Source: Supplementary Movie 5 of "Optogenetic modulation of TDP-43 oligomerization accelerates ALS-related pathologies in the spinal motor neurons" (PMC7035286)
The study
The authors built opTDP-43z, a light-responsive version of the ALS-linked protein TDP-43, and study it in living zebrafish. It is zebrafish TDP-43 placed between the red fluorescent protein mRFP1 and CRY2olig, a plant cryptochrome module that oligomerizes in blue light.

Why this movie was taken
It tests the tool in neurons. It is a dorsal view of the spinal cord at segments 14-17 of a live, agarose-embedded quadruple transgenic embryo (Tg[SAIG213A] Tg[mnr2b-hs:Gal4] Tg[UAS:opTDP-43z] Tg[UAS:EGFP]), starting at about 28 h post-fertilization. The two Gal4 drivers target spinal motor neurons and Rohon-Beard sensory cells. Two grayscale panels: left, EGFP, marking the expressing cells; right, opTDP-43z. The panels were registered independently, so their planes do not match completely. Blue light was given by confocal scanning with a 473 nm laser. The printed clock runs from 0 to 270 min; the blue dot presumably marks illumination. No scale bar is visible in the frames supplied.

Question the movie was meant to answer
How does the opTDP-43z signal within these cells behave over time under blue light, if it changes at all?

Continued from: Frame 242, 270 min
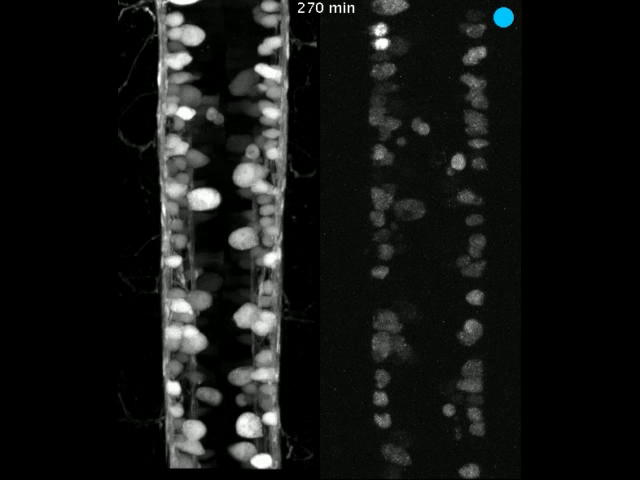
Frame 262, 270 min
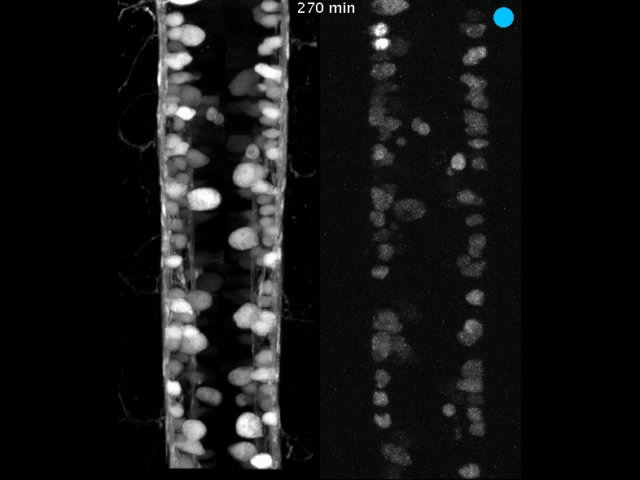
The neurons have done nothing new: the clock still reads 270 min, and every soma, opTDP-43z profile and piece of debris holds its place. This is the end point on hold, so it adds no further response to light.

The end state can be weighed as a whole. Several crowded lateral groups have opTDP-43z profiles that are broad, soft-edged and close in extent to their EGFP-filled somata, and the medial mid-cord cell is filled. Gradual spread into the cytoplasm explains this best, if light-driven CRY2olig binding hinders nuclear import or traps protein outside; overlapping nuclei and changed depth explain some cases but not a progressive widening that includes isolated cells. Intact neurons form no convincing large foci and their axon tracts show no detectable opTDP-43z. In other work, opTDP-43 is primarily nuclear and disperses through primary motor neurons within 3 h of blue light (PMC8012537), which fits. Tracing single somata through depth, with a nuclear marker and an unilluminated sibling, would show whether the protein leaves the nucleus here and whether light causes it.

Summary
TDP-43 is an RNA-binding protein that shuttles between compartments but resides mainly in the nucleus. In opTDP-43z, blue light makes the CRY2olig modules bind one another, while EGFP fills the whole neuron. At 0 min, motor and Rohon-Beard neurons hold opTDP-43z in compact, mottled bodies, presumably nuclei, much smaller than their somata. Through 60-90 min these barely change. Spreading begins in a few cells at about 120 min and continues to the end, when the signal covers roughly half as much area again; many profiles are then broader, dimmer and angular or tapered like the EGFP-filled somata. EGFP shows no such widening.

Nuclear confinement is therefore lost gradually. TDP-43 is actively imported and leaves passively (PMC5935693), and large assemblies are normally held in the nucleus (PMC10931518), so oligomerization probably hinders import or traps shuttling and new protein in the cytoplasm rather than pushing oligomers out. One neuron fragmented by 60 min, probably by apoptosis, and debris was remodelled until 270 min. Most other somata and the axon tracts persisted.

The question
Under blue light, the opTDP-43z signal changes slowly from compact and nuclear-looking to diffuse and soma-wide in many neurons. The medial mid-cord neuron is clearest: its profile grows about 2.5-fold, reaches the tip of its EGFP-filled soma by 180 min and fills the soma by 210-270 min around a darker patch that may be a depleted nucleus. Isolated nuclei widen later and less. Intact neurons form no convincing large foci, and their axon tracts show no detectable signal.

Bleaching does not explain this, because dimming does not widen a profile and debris keeps most of its opTDP-43z brightness. Depth shifts and overlap explain only some cases. Within this movie, cytoplasmic location is inferred without a nuclear marker, plane matching is imperfect, and without unilluminated siblings light cannot be shown to be the cause. Other work reports that blue light relocates opTDP-43 in spinal motor neurons and Rohon-Beard cells (PMC8012537).

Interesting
Neurons respond unequally. The two brightest opTDP-43z bodies near one end of the cord stay compact at 270 min, and so does at least one weak cell, while others of varied starting brightness spread. Cell type or import capacity may matter more than concentration, though brightness could hide leakage. Confidence is low to moderate. Test with subtype and nuclear markers, measuring nuclear-to-cytoplasmic ratios per cell.

The response depends on the cargo and the tissue. In companion movies, CRY2olig without TDP-43 clusters in motor neurons by 10 min and disperses after the light goes off, and opTDP-43z in illuminated muscle stays bright in nuclei while fine foci appear along the fibres. Here neurons instead fill diffusely over hours without visible foci. Relocation is reported to be almost absent in myofibres (PMC8012537). Neurons may import the oligomers less well or retain less of the protein on nuclear RNA. Confidence is moderate in the contrast, low on its cause. Test with import reporters and an RNA-binding mutant in both tissues.

Debris carrying opTDP-43z moves, splits and loses EGFP faster than intact somata do, while the mRFP1-tagged protein persists. Acidifying phagosomes could do this, since acid quenches EGFP more than mRFP1. Confidence is moderate that this is debris from dead cells, low on acidification and on opTDP-43z as the cause of death. Test with phagocyte and caspase reporters, a pH sensor, and EGFP-only and light-insensitive controls.

